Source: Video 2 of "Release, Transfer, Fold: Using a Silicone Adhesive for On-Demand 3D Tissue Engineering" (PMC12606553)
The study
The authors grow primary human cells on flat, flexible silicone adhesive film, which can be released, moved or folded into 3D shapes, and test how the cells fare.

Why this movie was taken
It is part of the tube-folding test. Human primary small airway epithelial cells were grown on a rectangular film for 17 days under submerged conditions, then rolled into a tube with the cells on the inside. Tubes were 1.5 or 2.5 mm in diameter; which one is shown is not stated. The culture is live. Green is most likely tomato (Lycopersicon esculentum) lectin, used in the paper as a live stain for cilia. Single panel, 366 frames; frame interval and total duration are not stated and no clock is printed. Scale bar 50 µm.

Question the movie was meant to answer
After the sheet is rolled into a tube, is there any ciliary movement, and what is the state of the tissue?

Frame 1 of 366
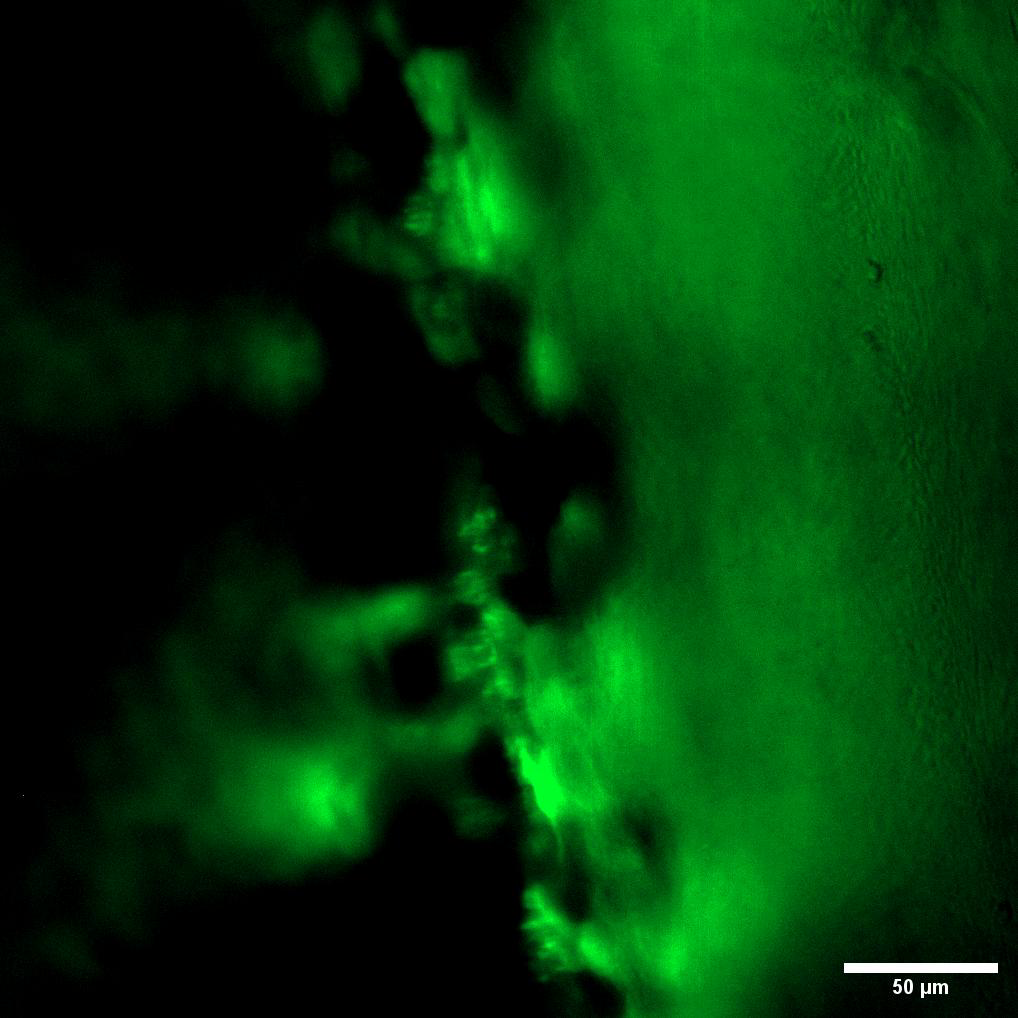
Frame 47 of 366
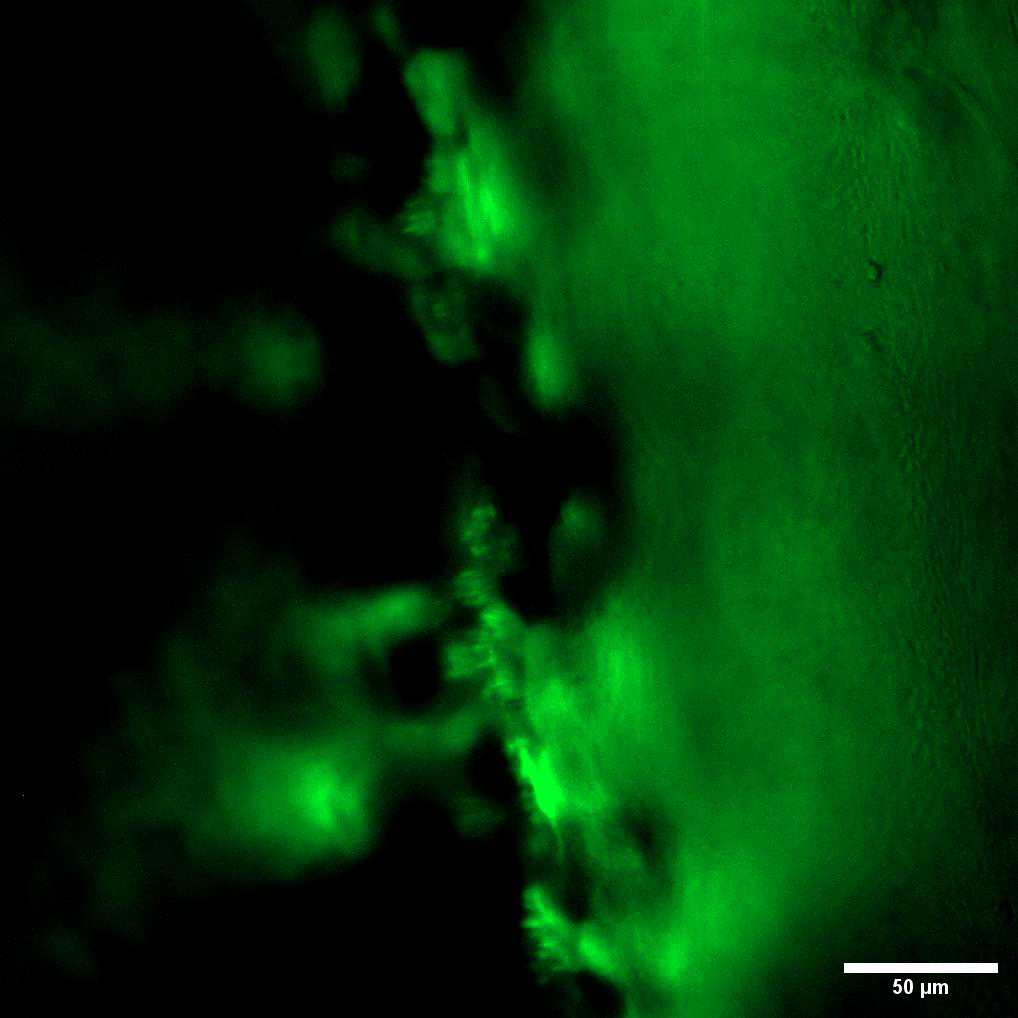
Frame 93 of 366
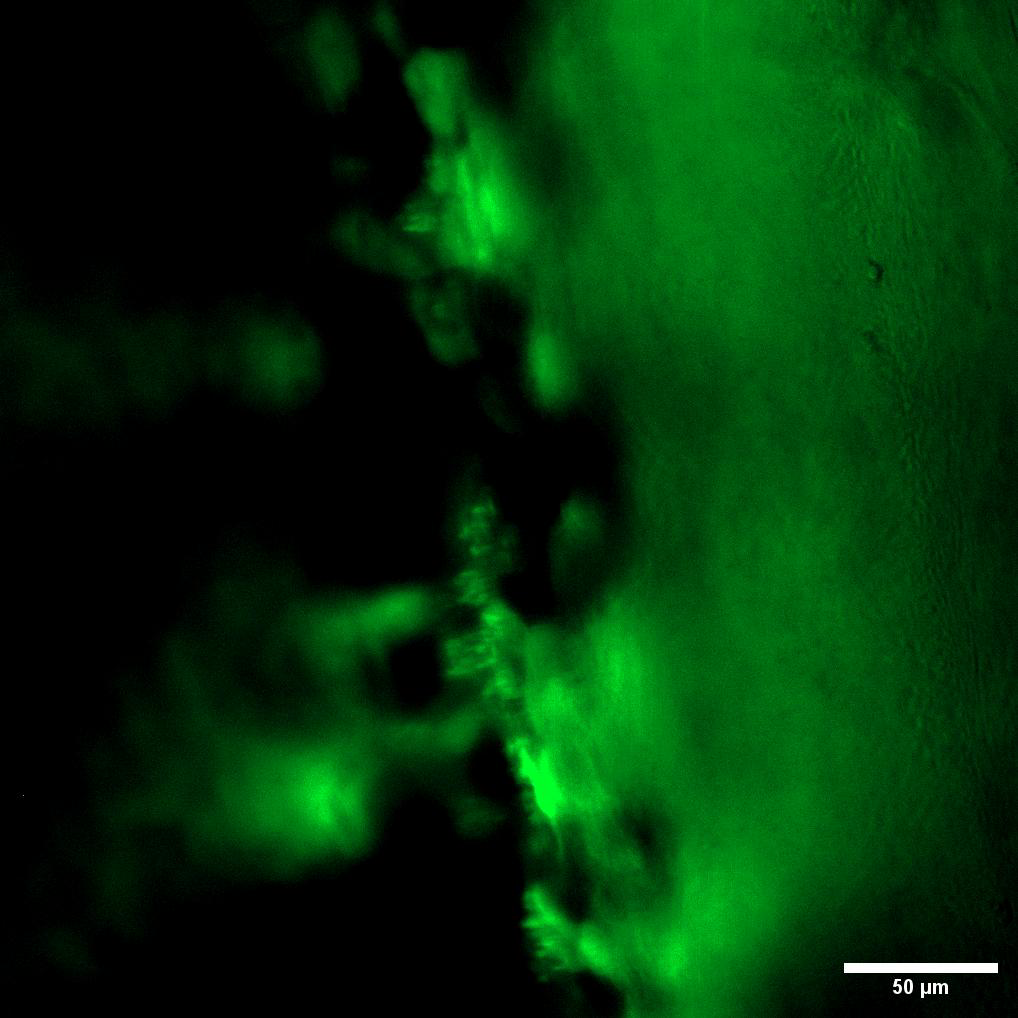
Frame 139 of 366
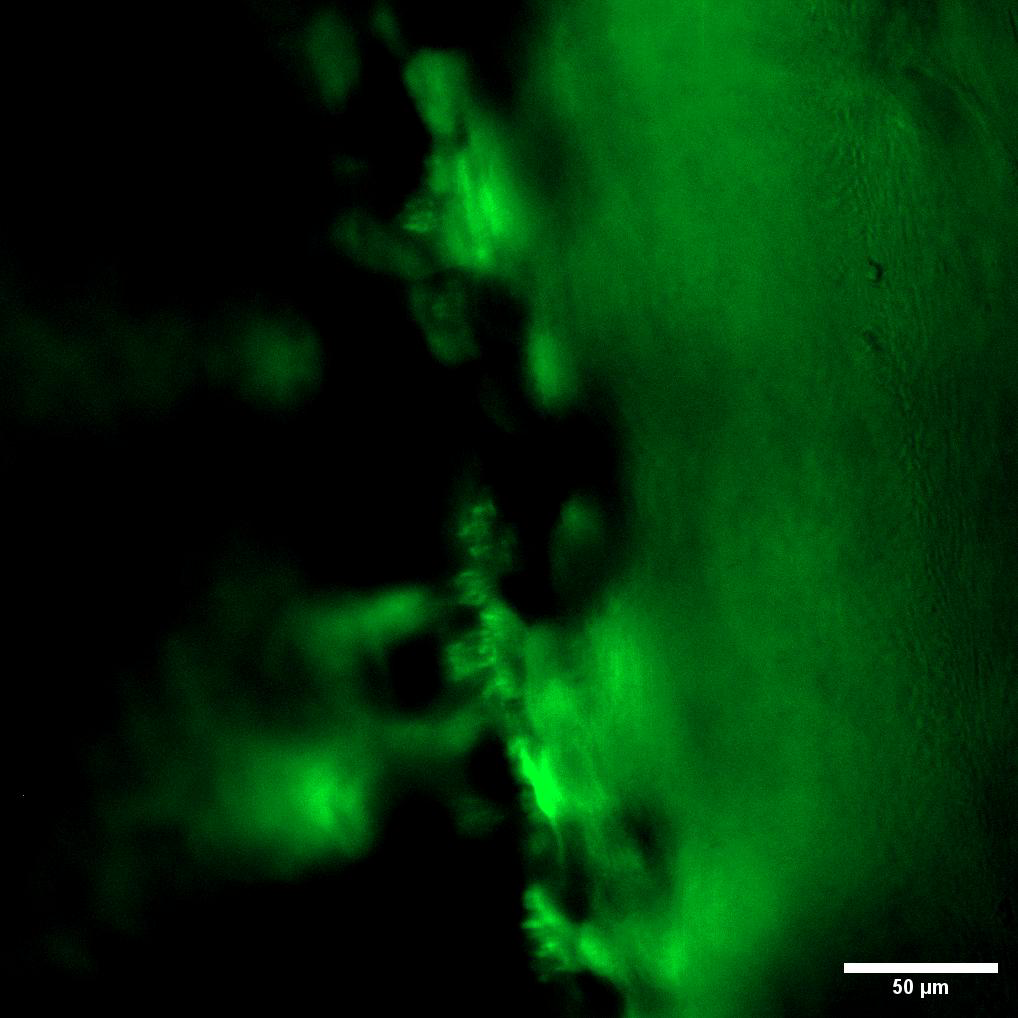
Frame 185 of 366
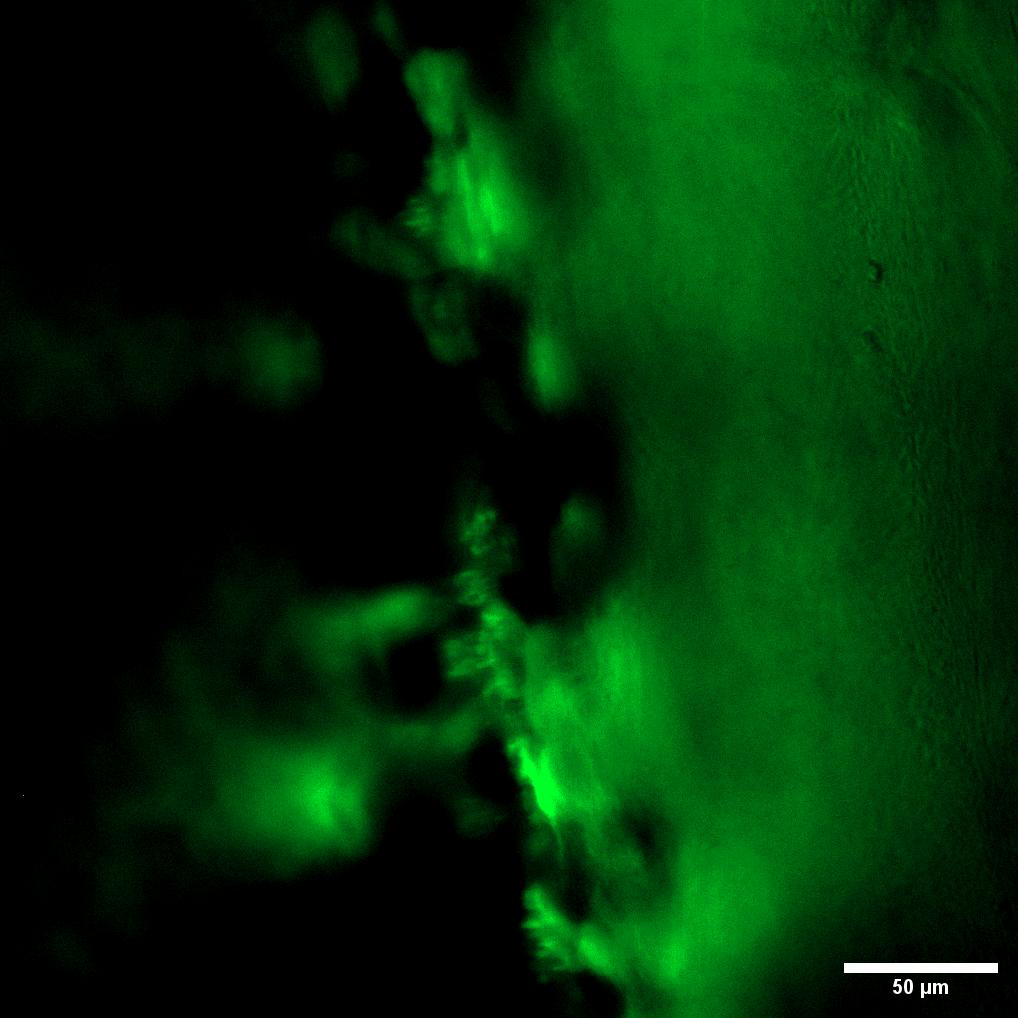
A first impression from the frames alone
Neighbouring ciliated tufts beat at different tempos and do not entrain one another. Seen: tufts change shape about fixed bases while the cell bodies stay still. Earlier frame-by-frame notes put the strip at about 6.8, 8 and 11 frames per beat within tens of micrometres, and all sites between about 5 and 17. Established: nearby airway cells can couple through fluid and tissue mechanics. Inference: gaps in the lining, raised clusters or immature polarity keep coupling below the level needed for locking, so the tissue behaves as independent oscillators. Different apparent periods mean different optical rhythms, although one site may register a stroke once and another twice.

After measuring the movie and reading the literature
Neighbouring ciliated patches each keep their own tempo
In one rolled-up lung-cell tube culture, cell-sized patches of beating hairs mostly keep their own rhythms and drift past each other even when they touch in the image (17 of 20 touching pairs), which is a known property of patchy ciliated tissue.

What could not be tested comes first. There is no flat control, no membrane or polarity marker, no independent check of camera rate, and too few clear cases to compare sites with and without a gap. Cause is therefore untested.

The observation itself is right. Motion is confined to ciliated tufts along the lining, two spots on the upper cluster and the lowest lining. The field does not drift and common flicker is 0.2%. A frequency map breaks the strip into cell-sized patches with sharp borders. At the stated 30 frames per second the upper tuft beats at 4.43 Hz, the tuft touching it at 3.84, the next at 2.55, others between 2.45 and 5.22: 6.8, 7.8 and 11.8 frames per beat, the reader's numbers. All 33 domains span 1.5-5.75 Hz.

These are not one rhythm counted differently. Neighbour ratios are not whole numbers, and the eight sites tested lack half-frequency power. Of 20 touching pairs, 17 slip at least two cycles in 11 seconds, two slip 1.5-1.7, and one is locked. Because domains were cut by frequency, I also compared fixed 5 µm tiles: those under 6 µm apart share a frequency in 55 of 95 pairs, against 13% by chance, and sharing falls to chance by 13-18 µm. Tempo is thus shared over about one cell width. The top view agrees: 3 of 3 touching and 16 of 23 near pairs slip, though 3 near pairs are locked. The close-up gives only four domains and its single touching pair is locked.

So most neighbours run independently, but 'do not entrain one another' is too absolute: the few locked pairs may be one cell or true entrainment. Gaps as the cause are unsupported, since patches touching in the image also slip; some may lie at different depths. A small phase-dependent speed change may be weak coupling or optical overlap; its test also fired for a distant pair.

The beats are three to four times slower than the paper's flat cultures. Aliasing would need 24-29 Hz beats, or a slower true camera rate. The same group reported 2.9 Hz at room temperature, although 37 °C is stated here.

The source paper says nothing of synchrony in tubes. The phenomenon is known: human bronchial cilia beat at their own frequency, shared within a cell; zebrafish patches restrict synchrony; human cultures 'do not beat uniformly'. Only the setting and the slip counts are new. Low interest.

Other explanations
1) One shared beat seen through harmonics or focus crossings: about 2%. Against: non-integer neighbour ratios, no f/2 power, steady slip.
2) Aliasing of faster, about 11-12 Hz beats: about 7%. For: flat silicone cultures beat at about 11-12 Hz at 140 fps, the median here is 3.3 Hz, and the file's true camera rate could not be checked. Against: 30 fps is stated, so aliases would need 24-29 Hz; tufts look crisp in single frames; the same group measured 2.9 Hz in human tissue at room temperature and a different lectin slowed mouse beating by 15%. The stated 37 °C counts against the cool-sample reading. Aliased rhythms would still differ between neighbours, with a different true spread.
3) Projection: tufts touching in the image lie at different depths; about 30% for any given pair. It weakens 'no locking at contact', not the difference in tempo. The top view only partly answers it (3 touching pairs).
4) Weak sub-locking coupling: A-B and E-F show phase-dependent speed changes of 0.01-0.07 Hz (R2 0.04-0.42; far pairs 0.004-0.05). Optical overlap at the borders gives the same signature. Surrogate test: negative for A-B (p 0.54), positive for E-F (p below 1/300) but also positive for the distant pair E-M, so not trustworthy. Unresolved.

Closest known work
Nearest: PMC5799192 (passages opened), human bronchial ALI cultures: cilia beat 'at their own frequency, direction and phase', and cilia on one cell share a frequency; flat, ALI, about 18 Hz; the passages read show no phase-slip count.
PMC9940908 (passages opened), zebrafish nose and brain: frequency patches fit single cells better than the carpet, synchrony only local (about 20 µm); cites Feriani 2017 for human airway (not opened). Same phenomenon and approach; other species, metachronal waves present.
PMC6467870 (passages opened): human ALI cells 'do not beat uniformly'.
PMC7468155 (passages opened): lectin-labelled trachea; nearby cells start beats at different times, yet mostly well coordinated.
PMC11092836 (passages opened): same staining approach; human 2.9 Hz at room temperature.
PMC10394421 (passages opened): frequency maps of airway cultures.
PMC4113993 (abstract only): hydrodynamic locking of Volvox cells falls with distance.
Left as new: only the setting (a submerged, rolled silicone tube) and the slip counts.

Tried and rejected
Drift, flicker, repeated frames. Harmonics. Domain-level distance dependence: Mantel rho 0.06, p 0.18 here; rho 0.20, p 0.004 in the top view, so no dependence is not general. The finer tile test does find sharing within about 9-13 µm in both movies, which replaces the Mantel result at short range. Weak-coupling test inconclusive. Not possible: gap vs no-gap statistics, flat control, polarity, cell borders, camera-rate check.

